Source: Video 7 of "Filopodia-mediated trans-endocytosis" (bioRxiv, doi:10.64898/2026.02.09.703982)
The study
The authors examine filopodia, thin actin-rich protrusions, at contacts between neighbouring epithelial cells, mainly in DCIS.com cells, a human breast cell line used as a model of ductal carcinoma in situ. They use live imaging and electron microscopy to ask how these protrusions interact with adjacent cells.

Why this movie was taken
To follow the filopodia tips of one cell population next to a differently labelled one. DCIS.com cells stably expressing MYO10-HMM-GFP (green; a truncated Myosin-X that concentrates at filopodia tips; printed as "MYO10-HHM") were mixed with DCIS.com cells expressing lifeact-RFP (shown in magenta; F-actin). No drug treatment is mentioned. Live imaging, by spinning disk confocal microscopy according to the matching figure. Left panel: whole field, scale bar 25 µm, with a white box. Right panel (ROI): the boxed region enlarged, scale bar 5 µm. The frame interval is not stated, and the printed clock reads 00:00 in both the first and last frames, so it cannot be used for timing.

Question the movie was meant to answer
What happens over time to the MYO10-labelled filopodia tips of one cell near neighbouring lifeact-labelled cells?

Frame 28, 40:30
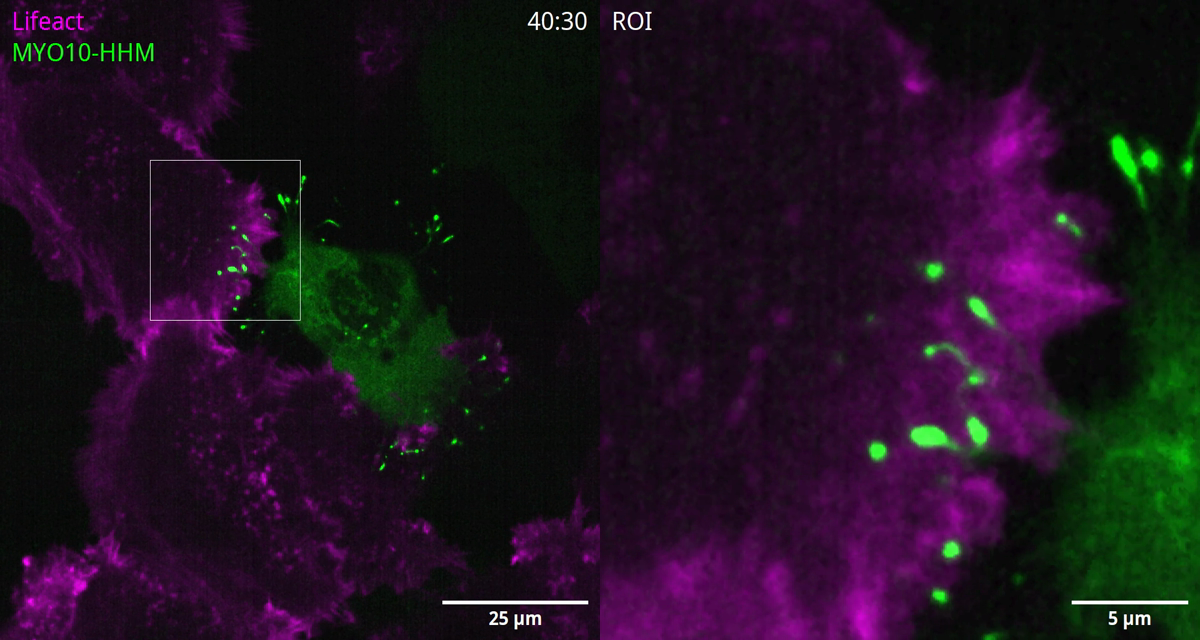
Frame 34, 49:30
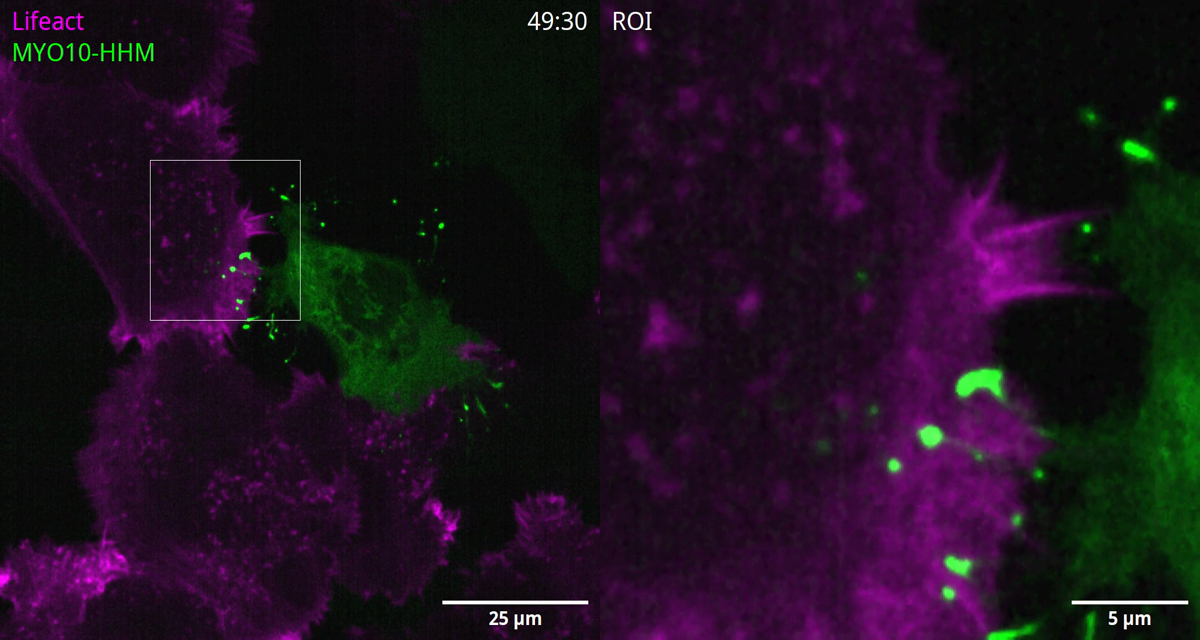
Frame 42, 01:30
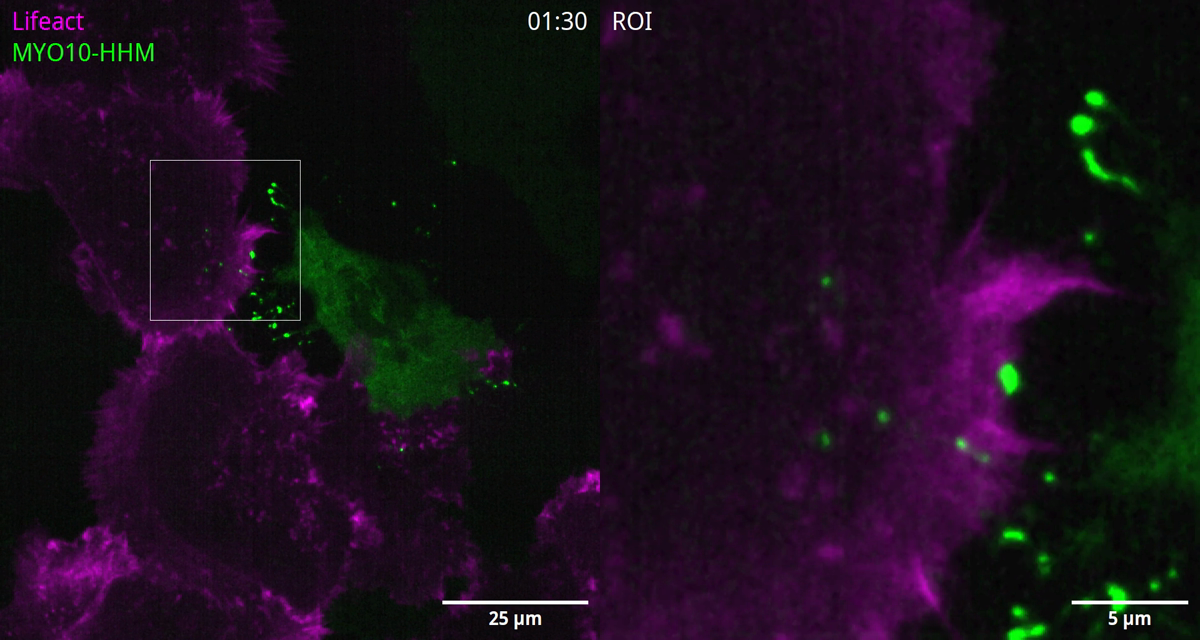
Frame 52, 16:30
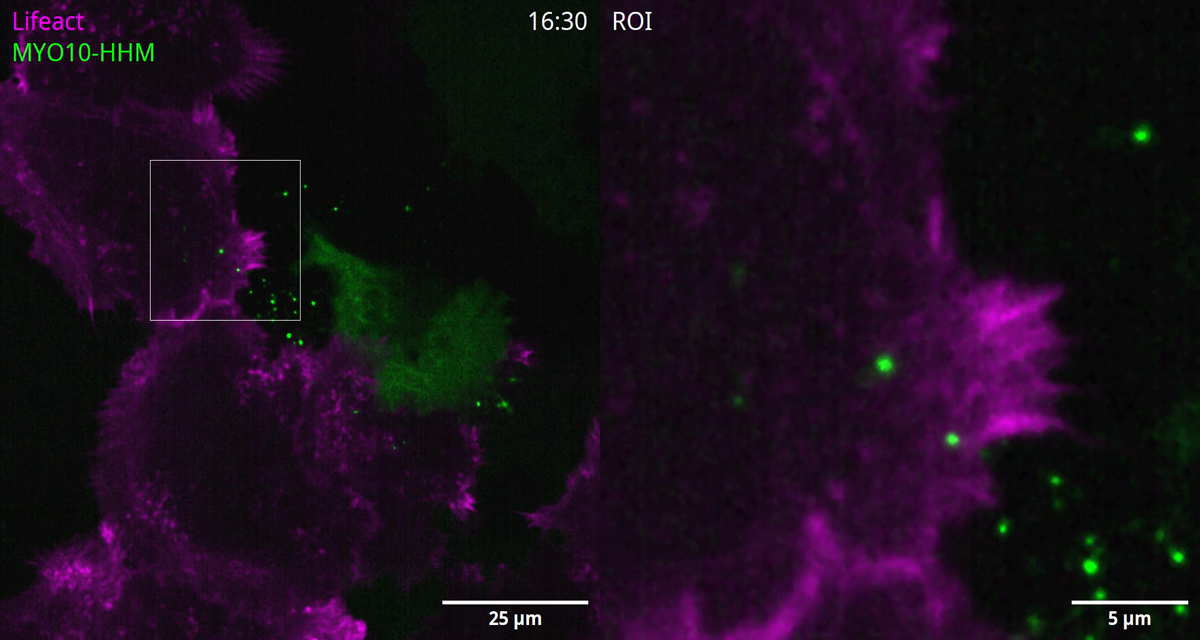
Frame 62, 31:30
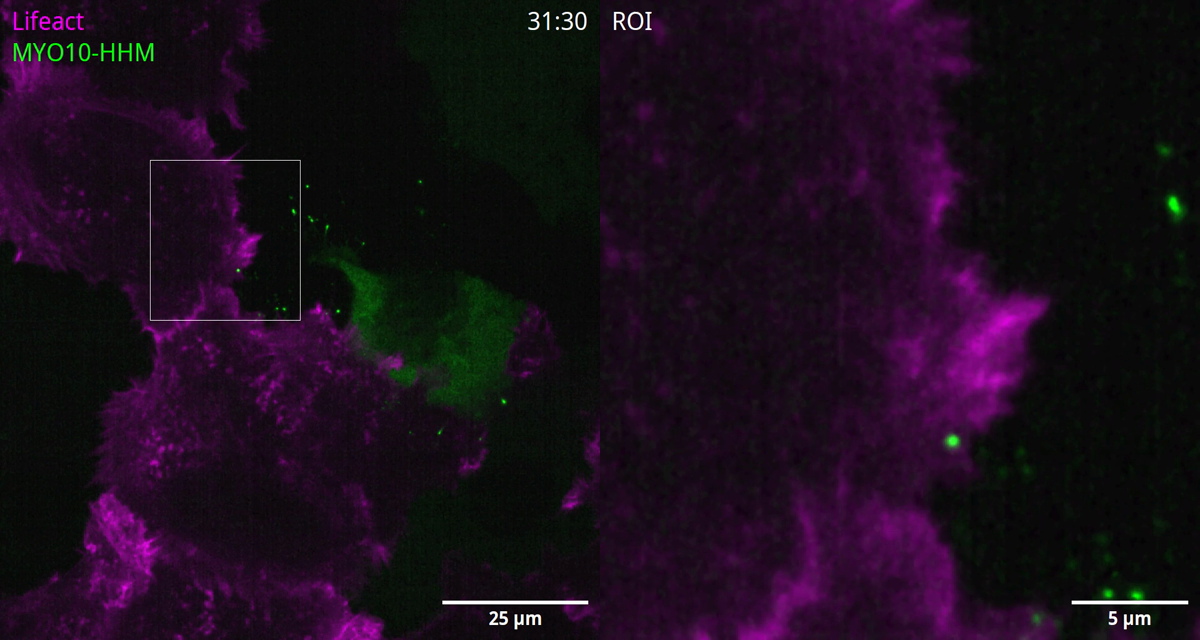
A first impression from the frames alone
A large filopodium tip appears to be taken from one cell and moved into its neighbour. Seen: a bright tip at the neighbour's edge dims, moves inward while the neighbour's lobe spreads the opposite way, is compact with no visible shaft about 4.7 µm deeper by frame 52, continues inward and is last faintly seen near frame 56 (1:22:30). Known: neighbours can internalise pieces of adjoining cells (trans-endocytosis). Inference: the tip detached and was internalised, which would make filopodia a route for passing membrane, receptors and motors between epithelial cells. Enclosure is not shown, and the track crosses blurred frames.

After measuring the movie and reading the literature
Neighbour cell probably takes in a filopodium tip
In one tracked event, a bright filopodium tip moves about 5 µm inward over the area of the neighbouring cell in 15 minutes, which fits the uptake of filopodium tips that the source paper itself reports from this same movie, although this movie alone shows neither the cut nor the enclosure.

First, what could not be shown. Uptake needs three tests: that the shaft is gone, that the tip is enclosed, and that it is the same tip throughout. Enclosure cannot be tested here, because there is no depth information and no membrane marker. The shaft test ran and came out weak: implanted shafts of up to 16 grey levels were found in at most 3 of 11 frames, and only 23 of 45 observations of tips outside the neighbour showed a strand at all. Not seeing a shaft therefore does not establish a cut. The identity test came out well to frame 53, where two tracking methods agree.

What is seen is one event. A large green tip at the magenta neighbour's margin in frame 42 is about 5.4 µm away by frame 52, 8 µm inside the lifeact edge, and probably about 9 µm away by frame 56. Part of the edge distance comes from the lobe spreading outward. Among 61 automatic tracks passing near the edge, this is the only clear inward run, in line with the authors' statement that most contacts retract.

The tip's dimming is optical. Its width grows from 0.7 to above 1 µm and returns to 0.6 µm, while two other puncta stay sharp. It left the focal plane and came back. In two of eight intervals it clearly outran the actin pattern in its plane; the others are slow, ambiguous or unusable.

The movie also blends adjacent frames, leaving a faint copy of each bright spot one frame earlier and later. The twins in frames 52-54 are copies. The wide blobs of frames 47-50 are not. The step from 53 to 54 is less secure.

Scission and uptake remain the best reading, about 65% likely for this event. A fragment on the neighbour's surface, or a tip on an unseen shaft, is not excluded. The support for uptake is mostly from elsewhere in the paper: xz views of puncta inside recipient cells, FIB-SEM of 47 tips with two membranes visible in 56%, and lysosome overlap. Video 5 shows a comparable severed PACSIN2 finger.

The finding is not new. This movie's own legend states scission and internalisation consistent with trans-endocytosis, Fig. 4D prints another example from the same field, and the Discussion proposes cargo transfer. Nearest outside relatives are filopodia-derived vesicles and engulfed Listeria protrusions. What remains is the timing and focus path of a single tip.

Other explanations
1. Detached tip riding on the neighbour's outer surface, about 17%. For: leaves focus, enclosure not shown. Against: comes back into sharp focus with lamella actin 8 µm from the edge.
2. Still tethered by a thin shaft, about 12%. For: implants up to 16 grey levels are mostly missed, and about half of outside tips show no strand. Against: the donor retreats while the tip runs inward.
3. Tracking swap with an older punctum near frames 51-52, about 6%. For: older deep puncta exist and the frame 51 blob is partly a copy. Against: continuous blurred track in 47-51; two tracking methods agree. Frames 53-56 are less secure.
4. Stage drift, whole-frame defocus, bleaching or duplicated frames: rejected.

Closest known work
Nearest: the source preprint (opened): same process, same movie, another tip marked. Left as new: only the timing and focus path of this one tip.
PMC11257967 (passages opened), review: filopodia and cytonemes cut into vesicles that recipients take up; release first, not engulfment of an inserted tip.
PMC10585809 (passages opened): macrophage filopodial tip vesicles and fibroblasts; shed vesicles, other cells.
PMC6974566 (passages opened): Listeria protrusions engulfed by a neighbour through caveolin; pathogen driven, PACSIN2 reported absent.
PMC9895827, PMC5895750 (search hits only, not opened): neuronal spinules.

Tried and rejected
Loss of shaft as proof of scission: rejected by the implant test. Drift, whole-frame blur, bleaching, duplicated frames. Fading as pure frame blending: cannot give wide moving blobs. In-plane actin flow as carrier: contradicted in 2 of 8 intervals, unresolved in the rest. Counting all deep puncta: noise dominated, not used.

